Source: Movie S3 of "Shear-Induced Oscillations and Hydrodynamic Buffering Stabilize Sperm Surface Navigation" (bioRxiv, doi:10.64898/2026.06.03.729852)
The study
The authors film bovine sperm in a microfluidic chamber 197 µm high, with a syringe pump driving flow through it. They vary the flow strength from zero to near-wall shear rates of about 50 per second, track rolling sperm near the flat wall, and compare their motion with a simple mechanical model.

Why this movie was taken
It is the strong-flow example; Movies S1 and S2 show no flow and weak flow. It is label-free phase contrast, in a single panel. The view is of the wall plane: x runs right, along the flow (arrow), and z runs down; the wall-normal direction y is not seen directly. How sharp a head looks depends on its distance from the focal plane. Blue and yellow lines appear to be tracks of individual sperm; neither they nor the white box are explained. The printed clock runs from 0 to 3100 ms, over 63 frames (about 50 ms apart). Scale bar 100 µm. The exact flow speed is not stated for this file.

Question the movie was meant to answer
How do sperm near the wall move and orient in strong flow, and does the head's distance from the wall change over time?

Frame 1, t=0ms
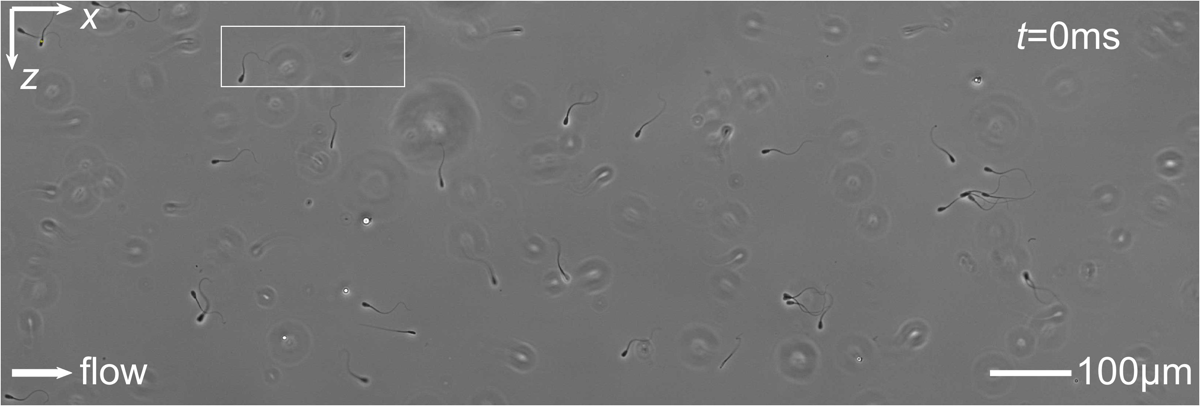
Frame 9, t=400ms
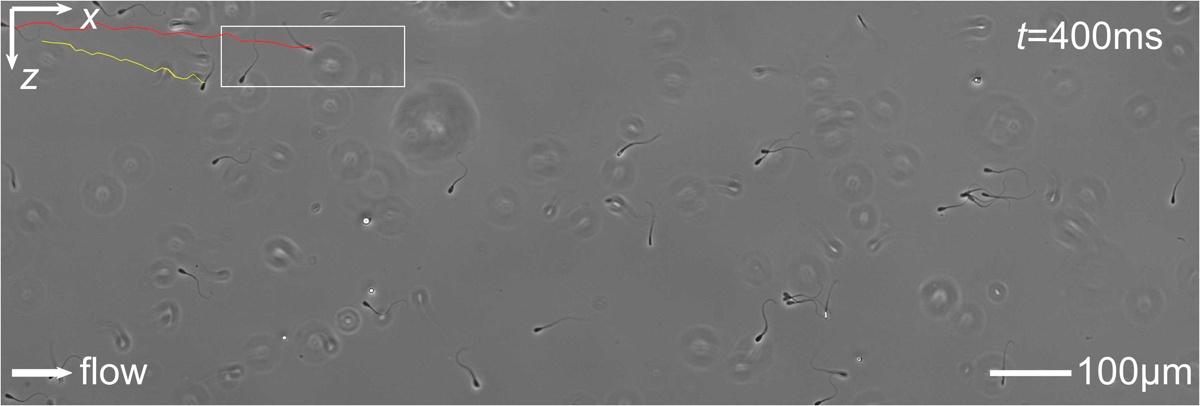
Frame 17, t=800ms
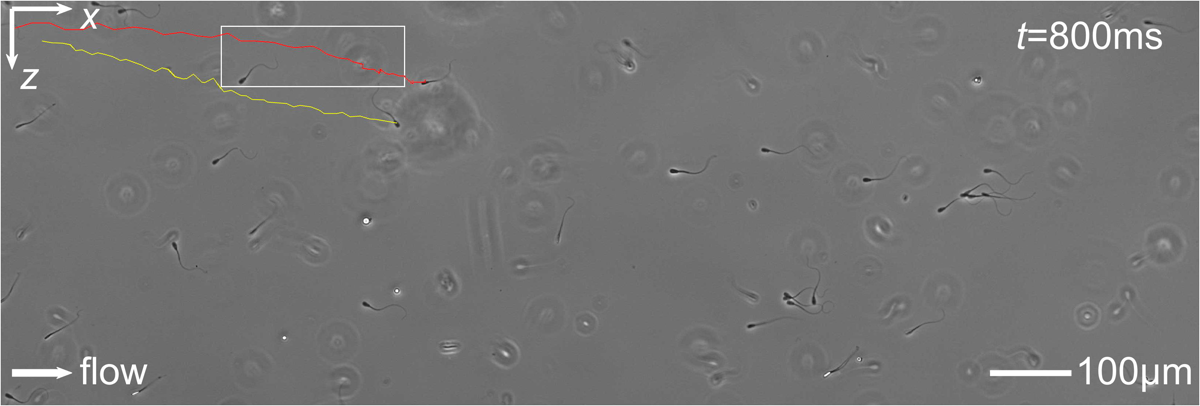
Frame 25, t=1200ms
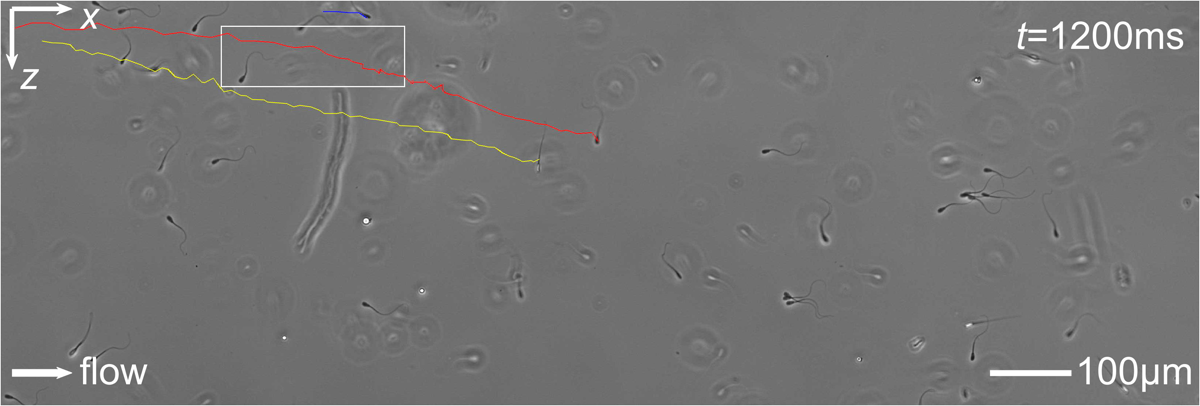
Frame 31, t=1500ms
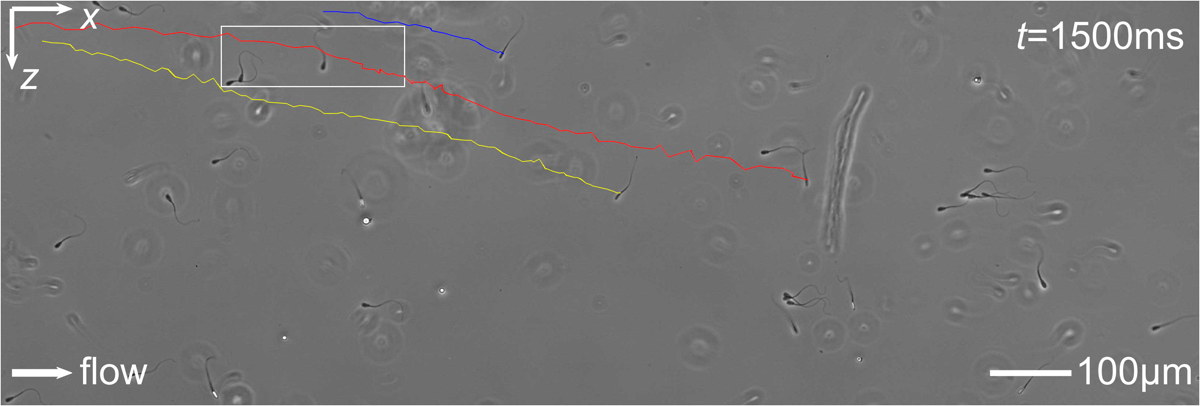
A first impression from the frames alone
Free sperm share one crossflow handedness while passive objects do not drift sideways. Seen: all three tracked cells advance toward +z throughout, and most sharp drifting sperm carry their tails on the -z side; I found no clear free cell progressing toward -z. The slow bright particle and the large fibre keep nearly the same z while crossing the field, so a sideways chamber flow is unlikely. Established: mammalian sperm can have chiral beats and roll with a preferred handedness. Inference: the axis of alignment could come from shear, but the choice of +z over -z needs a broken symmetry such as beat or roll chirality near one wall. A contribution from entry bias remains possible.

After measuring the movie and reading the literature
Sperm in strong flow all veer one way
In strong flow all 33 tracks of in-focus swimming sperm near one wall drift sideways to the same side while passive particles go straight downstream, as the source paper already plots; most of the few blurred cells that move sideways, probably at the opposite wall, go the other way.

Bovine sperm near a wall normally turn into weak flow. In this strong-flow movie they are carried downstream, and the first reader noticed that they seem to swim to the same side. That is correct for in-focus cells. I tracked every dark, sharp object automatically. All 33 of 33 sharp tracks that move sideways, at most about 29 cells, go toward +z at 135 ± 29 µm/s, with the tail on the -z side. Three separate snapshots give 9/9, 12/12 and 10/10, so it does not rest on the three cells the authors drew.

The decisive experiments were not filmed: flow reversal, refocusing on the other wall, and a population of immotile sperm. The controls are the accidental ones in the field. A slow bead, small debris and several round defocused objects keep their z position within about 10 µm/s. One sharp sperm shows no beating in nearly every frame, flips round once like a passive rod, and goes straight. It is a single cell, but it shows what a sperm-shaped body does without evident swimming. The sideways motion is therefore most likely swimming.

The statement that no cell goes to -z fails outside the focal plane. Among strongly defocused, slow objects that move sideways, 11 of 12 go to -z, or 10 of 11 if two are one cell. Slow speed with large defocus suggests the far wall, and a swimmer of fixed handedness should mirror its drift there. Depth was not measured, the ring-size difference is small, and one ring goes to +z, so this is likely but not shown. Chirality as the cause is an inference from symmetry.

The weak-flow movie repeats the pattern: ten fast lateral tracks, about six cells, go to +z; one fast blurred object and some slow tracks go to -z. Without flow I saw no common side.

The main finding is already in the source. Fig. 1 shows trajectories fanning to +z; Fig. 2 and Fig. S3 plot negative ψ and positive transverse drift near 130 µm/s; the text describes oscillation about -π/2 and a dominant leftward mode. The model breaks symmetry through the wall rotlet term, whose sign differs between walls. Earlier work reported chirality-linked transverse drift of sperm at low shear and one-sided oscillation in bacteria.

So the observation is confirmed for sharp cells, the interpretation is supported, and novelty is low.

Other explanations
1. Sideways flow or camera tilt: about 2%. Bead, debris and the non-beating sperm have vz 0 to -8 µm/s, slightly the wrong sign.
2. Entry or history bias: about 5-8%. Same sign over the whole field and all 63 frames, and again in S2; but cell history upstream is unknown and only one strong-flow movie exists.
3. Selection of sharp cells: real. Sharp cells are one wall only; the minus side appears among blurred cells.
4. Which chiral torque (wall rotlet torque or flagellar chirality in shear): cannot be separated here. The paper's model uses the wall rotlet term.
5. The -z rings are cells defocused near the same wall or in the bulk: about 20%. Their rings are as large as or larger than the mid-channel object's, but depth was not measured, and a mid-channel object also went -z.

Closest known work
Nearest: PMC4031982 (opened; human and bull sperm). Same: transverse drift under shear attributed to flagellar chirality, spiral upstream paths in a cylinder. Differs: shear 0.2-9 per s, upstream regime, weak transverse drift in bull. It observed lower and upper walls.
PMC6668461 (opened; E. coli to 50 per s). Same: circling, upstream, then oscillation biased to one vorticity direction, then both. Differs: bacteria.
PMC8387022 (opened; bovine rolling): passages read do not give a shared side at high shear.
PMC4804285 (opened; human): chirality gives lift perpendicular to flow; about upstream turning.
PMC7351478 (opening only): chirality-induced bacterial rheotaxis in bulk.
Left as new: only the within-movie comparison of sharp and blurred cells and one non-beating control.

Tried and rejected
Strict patch matching gave mostly near-static patches and was set aside. A first ring tracker found 4 lateral movers to -z and none to +z at the 40 µm/s cut; a looser one found more, including one genuine +z ring, which counts against a perfect mirror. One '+z ring' (#2) was a tracking jump, dropped after viewing. Repeated fragments were merged; a further check found one possible double count among the -z rings. Tracks outside the dark set but drifting are rings, debris, the box edge and one label-damaged sperm at +39. Scale bar, labels and drawn lines were masked; the yellow cell's tail vector is partly disturbed by its line.

